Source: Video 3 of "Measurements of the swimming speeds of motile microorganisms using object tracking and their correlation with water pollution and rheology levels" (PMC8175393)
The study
The authors film Paramecium aurelia, a single-celled ciliate, swimming freely in small wells, track each cell automatically with a MATLAB script using a Kalman filter, and calculate swimming speed in media of different viscosity or with added water pollutants.

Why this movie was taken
It belongs to the heavy metal tests, zinc chloride and copper sulfate. A title card gives the concentrations as 1X and 5X the permissible limit (PL) for drinking water; PL is 5 mg/l for zinc chloride and 2 mg/l for copper sulfate. The control medium in the study is lettuce infusion without pollutant; whether it is shown here is not certain. Cells were filmed with an inverted light microscope, 5x objective, in an open PDMS well of 1.3 × 1.1 × 1 mm; no fluorescent marker is described. Recordings were made at 15 frames per second for three minutes; playback speed, panel layout and time after mixing (the study used 0, 24 and 48 h) are not stated for this file. The movie opens and closes with text cards.

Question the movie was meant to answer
How do Paramecium cells move in water containing heavy metals at these two concentrations, and does their movement differ between conditions?

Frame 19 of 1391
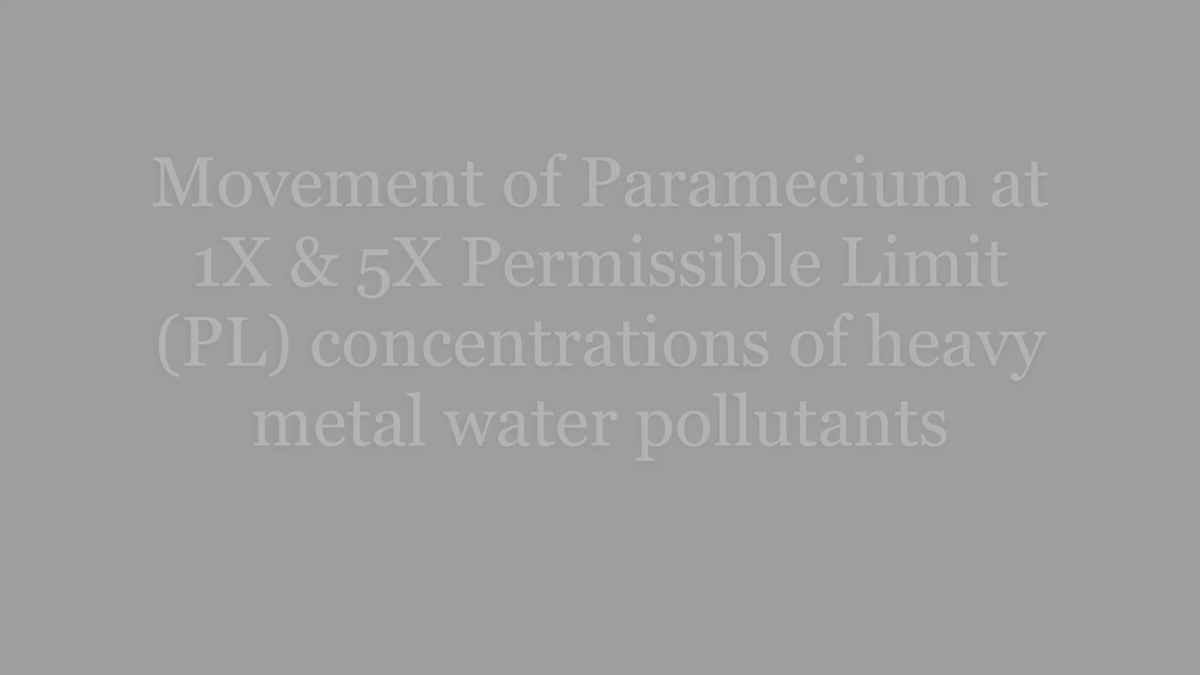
Paramecium aurelia is a single cell, a little over 0.1 mm long, that swims with thousands of cilia. From other work, dynein motors bend each cilium using ATP, and neighbouring cilia beat in metachronal waves that drive the cell forward along a helix. The membrane sets the direction: when the front end hits an obstacle or meets a repellent, voltage-gated calcium channels in the ciliary membrane open, calcium rises inside the cilia, the power stroke reverses, and the cell backs up, turns and sets off again. In a well only about ten body lengths wide, cells should meet walls often, so turns alone will not indicate toxicity.

The experiment asks whether zinc or copper disturbs this machinery. Both metals could plausibly act on membrane channels, on dynein and other thiol-containing proteins, or on the mitochondria that supply ATP; copper can also drive oxidative damage. Slower swimming, more frequent reversals or immobility would hint at different targets, though speed alone cannot separate them.

No cell is visible yet: the frame holds only the title card, naming 1X and 5X the permissible limit. The cells' starting state, and whether an untreated control is included, remain unknown.

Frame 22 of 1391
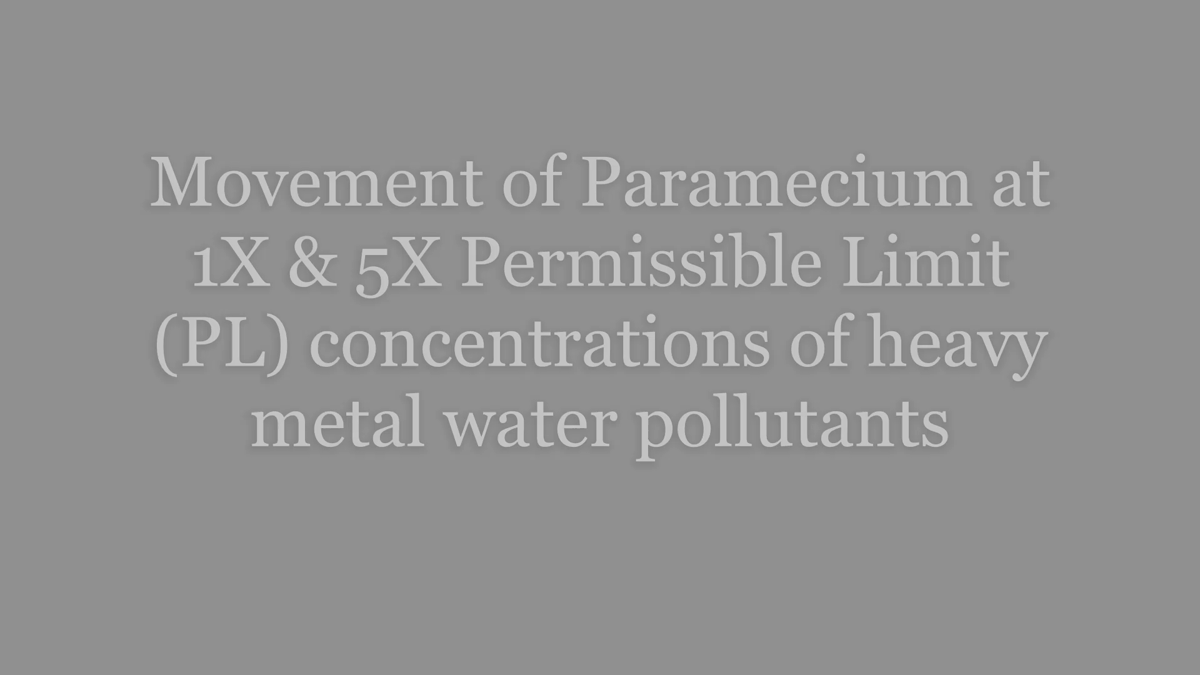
No Paramecium has come into view: only the title card's lettering has sharpened, so these frames say nothing about how the cells respond to metal.

The doses named on the card do help set expectations. If the limits refer to the salts by weight, 1X is about 37 µM zinc chloride and roughly 8 to 13 µM copper sulfate, depending on whether it is hydrated, and 5X is five times that. The cilia and membrane meet free metal ions, though, and organic matter in a lettuce infusion, if that is the base medium, would probably bind part of them, copper especially. The effective dose could therefore be well below the nominal one, and equal "X" values do not mean equal exposure to the two metals.

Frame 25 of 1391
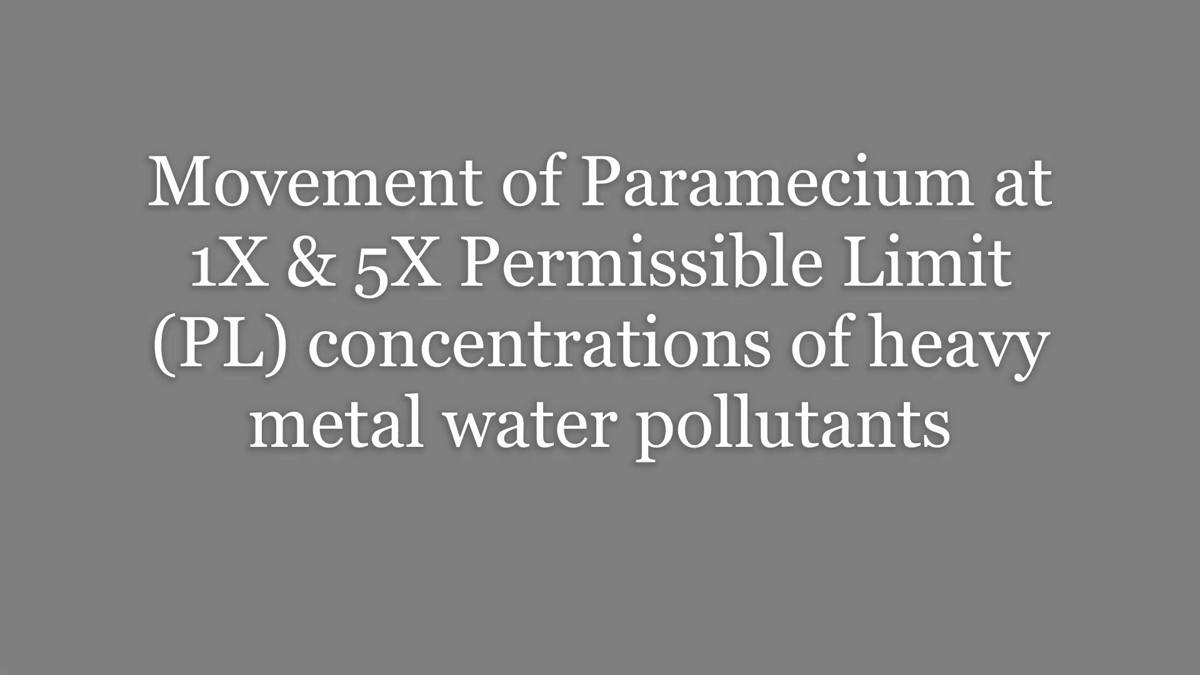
No Paramecium is visible yet; the same title card has only faded in more fully, so this interval adds no evidence about swimming in zinc or copper.

One point is worth settling before cells appear: exposure time matters as much as dose. From other work on ciliates, a metal acting at the cell surface, on membrane channels, can alter swimming within seconds to minutes, whereas damage that depends on uptake, such as loss of mitochondrial ATP or oxidative injury, usually builds over hours. Cells can also defend themselves over hours by making metal-binding metallothioneins, as shown in Tetrahymena, so a cell might slow and later partly recover. The card names the doses but not the time after mixing, so any difference between conditions will be hard to assign to a fast or slow mechanism.

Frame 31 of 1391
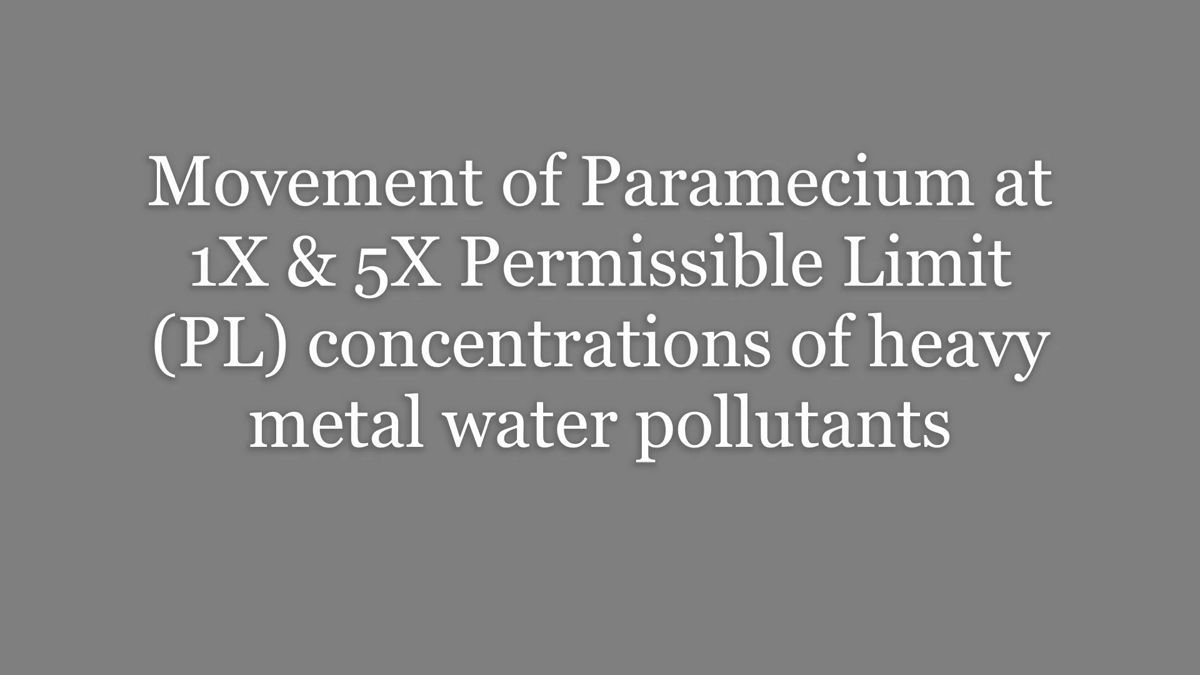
Paramecium is still out of view: the title card is unchanged, so this interval adds nothing about how the cells swim in zinc or copper.

When cells do appear, their speed should report ciliary output almost instantly. At this size and at typical speeds of around 1 mm/s, known from other work, viscous drag far outweighs inertia, so a cell whose cilia stop beating halts within a small fraction of its body length instead of coasting. Trace amounts of metal salt would not measurably thicken the water, so slowing in metal would more likely come from weaker, slower or poorly coordinated ciliary beating, or from more frequent reversals, than from added drag. A well viewed from below also hides vertical swimming, so a cell heading up or down could look slow while its cilia work normally.

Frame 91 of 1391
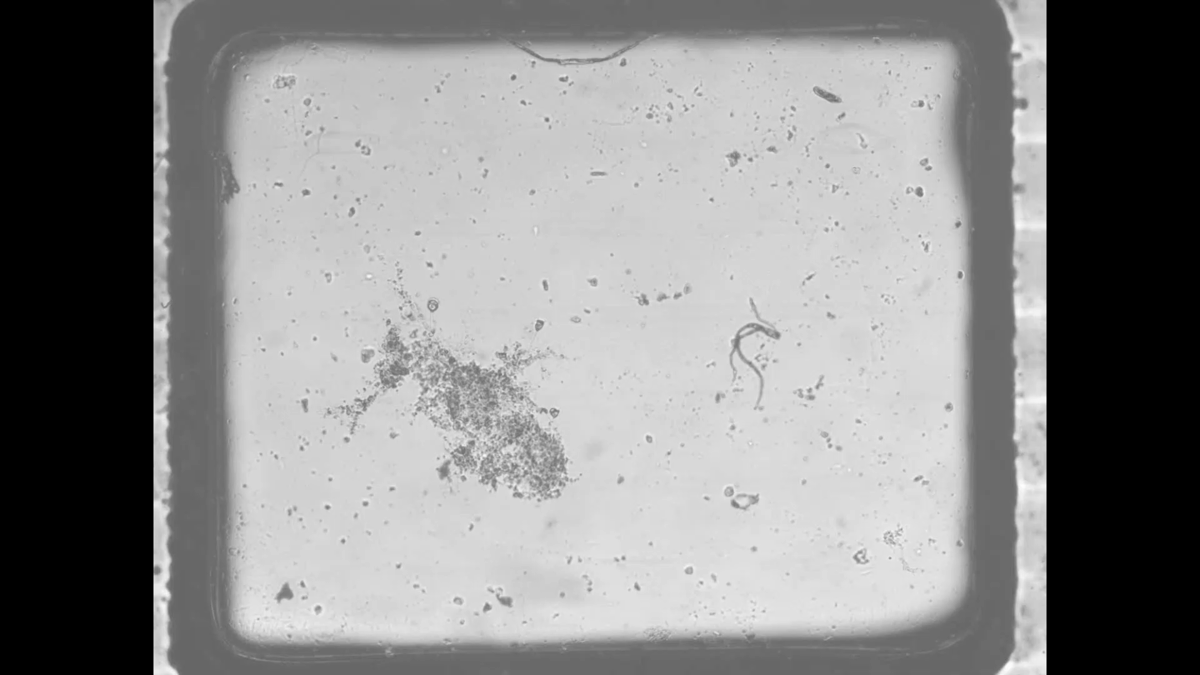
The well is now in view, and its clearest living cells are attached, not swimming. At least two small bells stand out from the large granular mass on thin, straight stalks, so they are probably stalked ciliates such as Vorticella; the one nearest the upper edge shows a rounded rim, as if its oral disc were open. An extended stalk and open mouth are the usual feeding posture, known from other work, so these cells look intact in this water.

The best candidate for a free swimmer is a compact, elongated body near the upper right wall. Scaled to the 1.3 mm well it is only about 58 µm long, roughly half the expected Paramecium length, so it could be a tilted cell, another ciliate or debris; sustained movement along a path would settle it. The well is about 1 mm deep, so cells above the focal plane could be missed.

The mass is probably a floc of bacteria and decaying plant matter, as expected from a lettuce infusion. It could feed both kinds of ciliate and bind metal, lowering exposure. Nothing here identifies the metal or dose.

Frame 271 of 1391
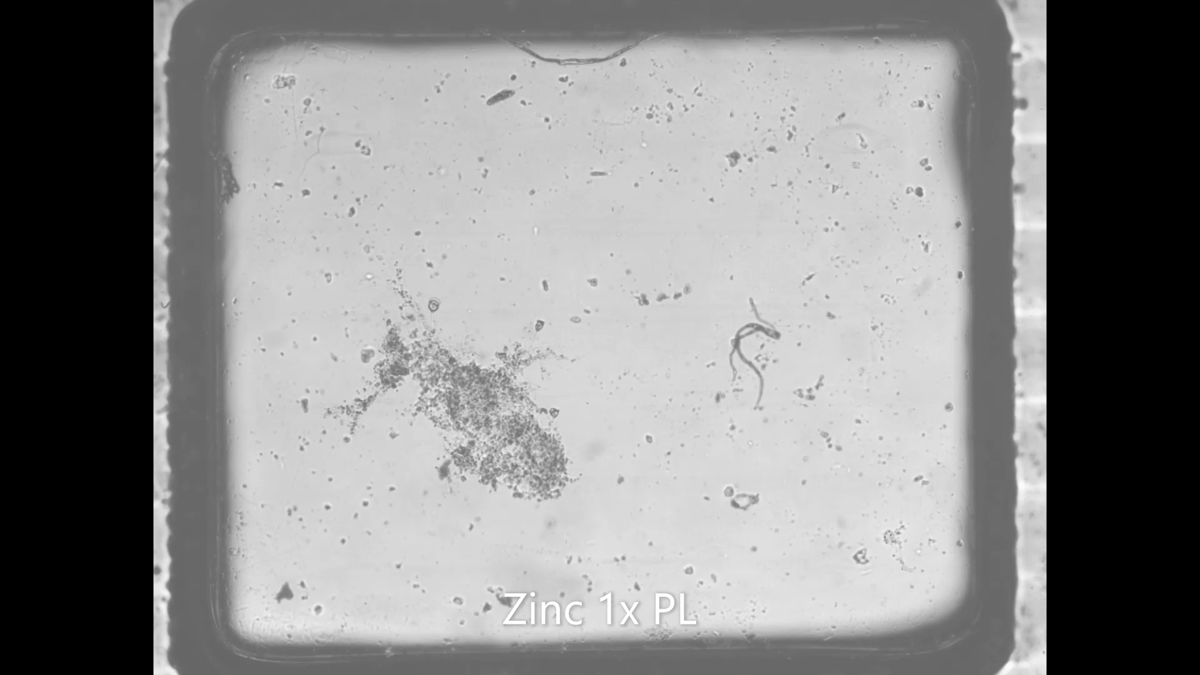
One small swimmer crosses the zinc 1X well under its own power: it travels to the top wall, its front end meets the curved inclusion there, and it slides along the inclusion's inner side before leaving beyond it. Its long axis swings with its path and its course weaves gently from side to side, as expected if cilia drive it end-first along a helix; a particle carried by flow would do neither. It falls from nearly 4 to about 2 µm per movie frame while in contact, then recovers its pace, with no backing visible. This fits contact with a surface more than a full avoiding reaction; from other work, Paramecium and other ciliates slide along surfaces (PMC6284593).

It covers roughly 0.6 mm, but without the playback speed this cannot be compared with a normal Paramecium. It stays about 57 µm long along nearly the whole path, making tilt a weaker explanation; it may be a small cell or another ciliate. Meanwhile the stalked cells on the floc stay extended. Zinc at this dose has not abolished propulsion or steering, but one swimmer without a control cannot show whether it is slowed.

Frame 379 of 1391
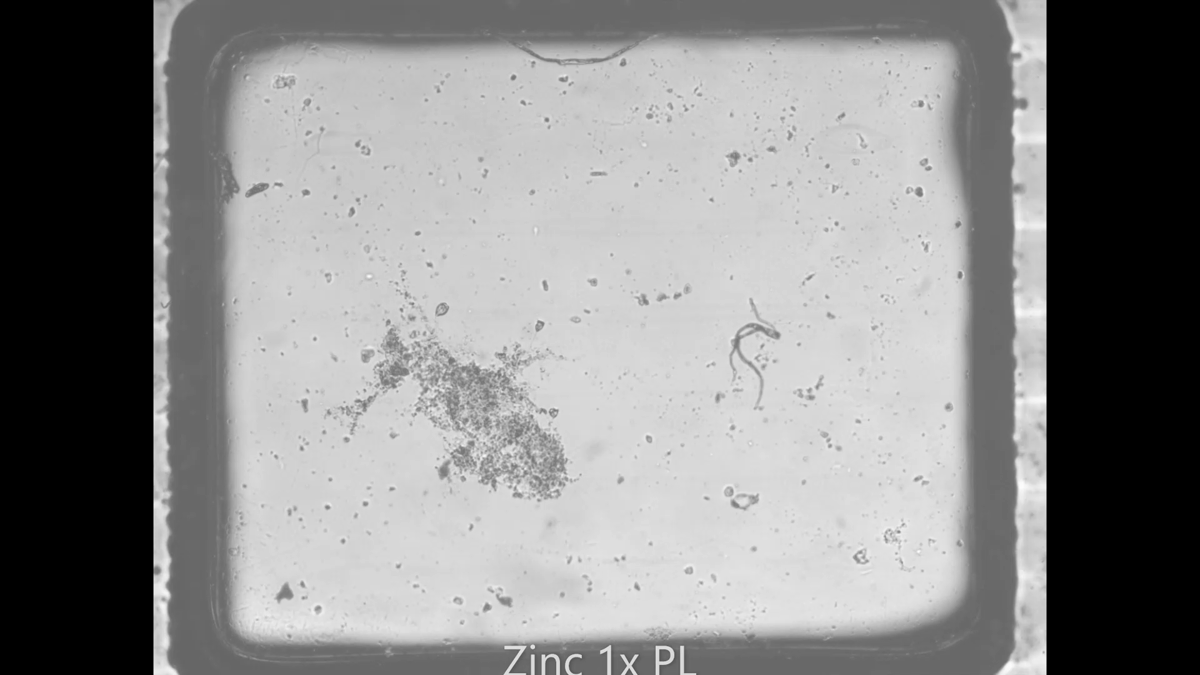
The swimmer sustains steady forward drive across open water, covering about 0.46 mm (roughly eight body lengths) toward the side wall with no visible reversal. It swims a shallow helix: its axis swings through about 15° and its path weaves about 5 µm to each side, once every 38 or so movie frames, so it gains about 160 µm per turn. This is coordinated beating with little calcium-triggered backing under zinc 1X. The cell sometimes freezes for a step and then jumps, so movie frames are not a reliable clock. From other work, Paramecium turns about once a second (PMC9946239); if this cell did too, it would swim at roughly 160 µm/s, below the usual 500–1000 µm/s, but uncertain timing and identity prevent calling this zinc slowing.

A stalked ciliate on the floc, probably Vorticella, contracts. Its straight stalk and open rim are clear beforehand; the cell then snaps about 60 µm toward the floc within a few frames, rounds up and shoves nearby particles, and afterwards moves gradually back out, regaining its bell shape. From other work, calcium binding makes the spasmoneme contract within milliseconds, and pumping the calcium away allows re-extension over seconds (PMC6189993). A second stalked cell stays extended. One such twitch is normal behaviour, so it does not by itself indicate zinc irritation.

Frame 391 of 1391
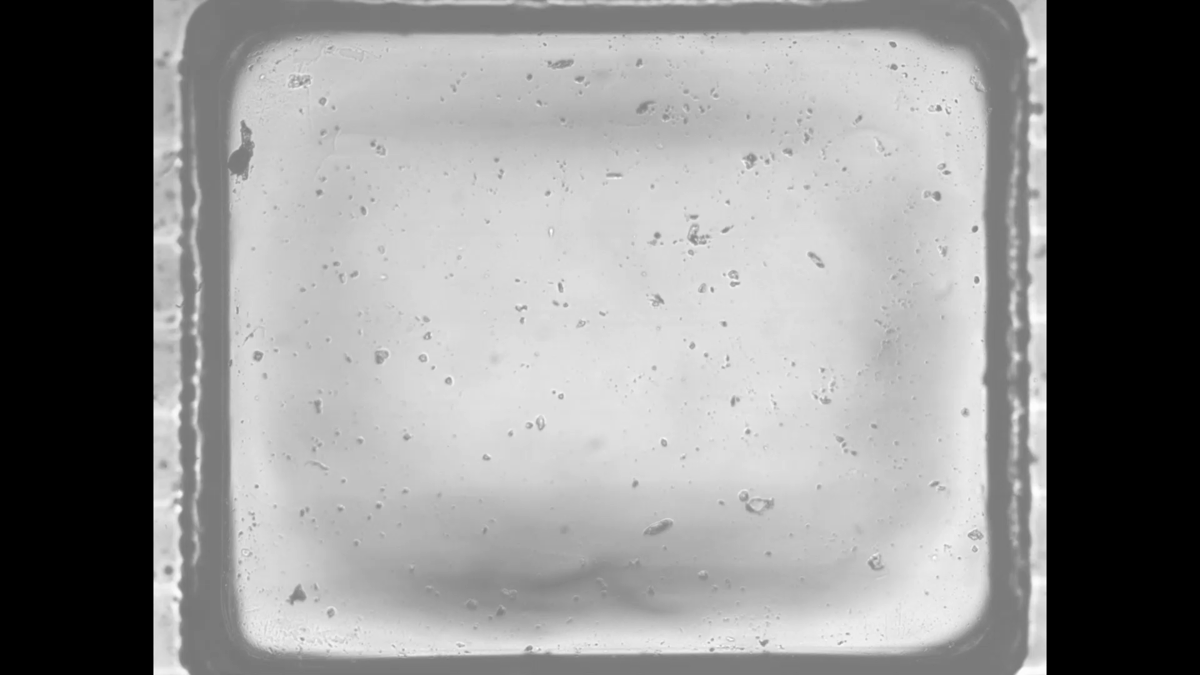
No living response can be read across this interval, because the movie cuts from the zinc 1X recording to another. The new condition is unlabelled here; zinc 5X would be the natural next step, but that is a guess.

The best candidate cell lies near the bottom wall: about 55 µm long, tapered and smooth-edged, with granular contents that could be food vacuoles, and close in length to the earlier swimmer. Two bodies near the top wall and one in open water toward the right wall are also elongated, but they have ragged or bent outlines and could be debris. A single frame cannot show whether cilia drive any of them. The large floc and its stalked ciliates are absent, so these cells may have less bacterial food and less metal-binding material around them.

Many small specks reappear in the same pattern, so they are probably fixed to a reused well or moulded into it, not immobilised cells. Fixed specks cannot report water flow, so active swimming has to be judged from a cell's own steering and path.

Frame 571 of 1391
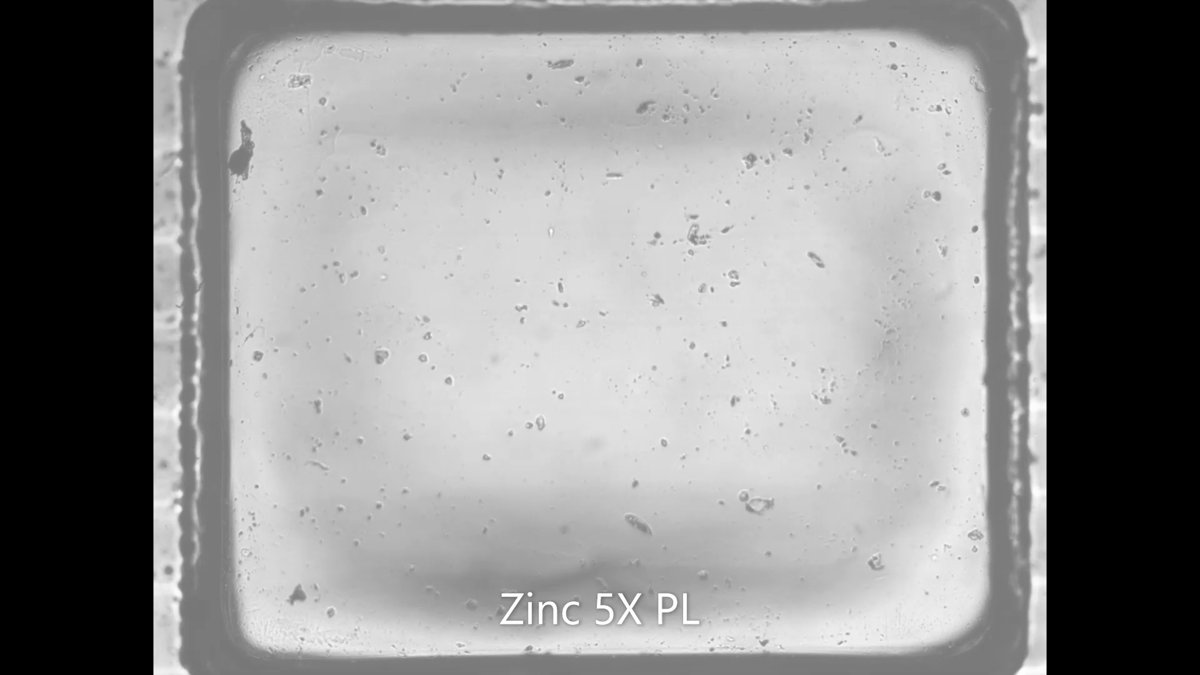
At zinc 5X, now confirmed by the label, one ciliate still swims but curls its path so tightly that it gains almost no distance. Its axis turns through about 305°, always in one sense, while its centre moves end-first round a loop only about 40 µm across, shorter than its own body. Late in the interval it stops advancing along its axis and only pivots, more slowly, ending about 35 µm from its start. The zinc 1X swimmer crossed many body lengths.

End-first motion and active turning imply beating cilia and available ATP, so this looks like unbalanced steering rather than paralysis. From other work, mild membrane depolarisation reorients only some of the cilia, which may be how a ciliate turns without reversing (PMC8208649). Zinc could disturb membrane channels this way, but a cell circling against the floor or feeding there could look similar.

The three ragged or bent bodies never move or turn; they are probably debris, though immobile cells are not excluded, so they cannot be counted as poisoned.

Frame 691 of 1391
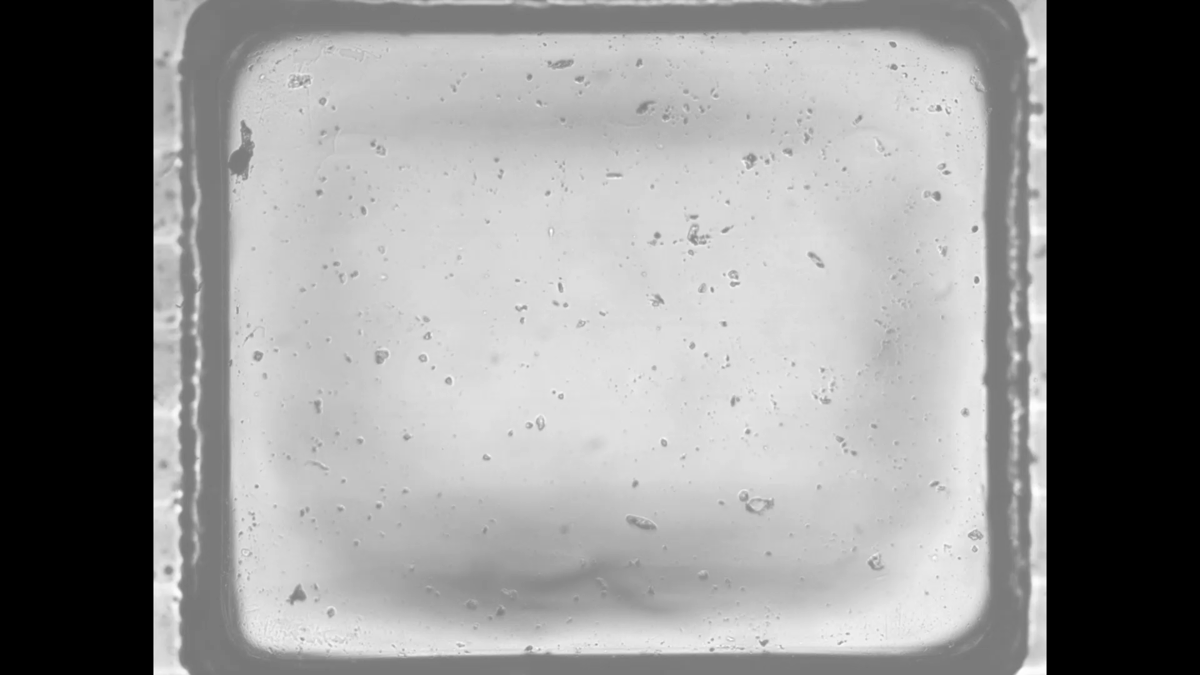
The ciliate in zinc 5X keeps its cilia working but still makes no headway, turning a little more than half a revolution, again in one sense. At first it pivots slowly with almost no advance along its axis; about a third of the way through, its turning speeds up roughly threefold, and in the second half it moves end-first again round a very small arc. This suggests a persistent lopsided drive of varying strength. One brief avoiding reaction would be expected to end in renewed forward swimming away from the spot.

Its centre strays only about 15 µm and returns to within roughly 5 µm of its start. A half-turn about a tethered tip would carry the centre about 50 µm, so being held by one end looks unlikely, and the larger loop it swam earlier argues against attachment near its middle. Circling or feeding against the floor remains possible, as does whirling from mild depolarisation. The other bodies stay motionless, so zinc's effect still rests on one identifiable swimmer, with no control.

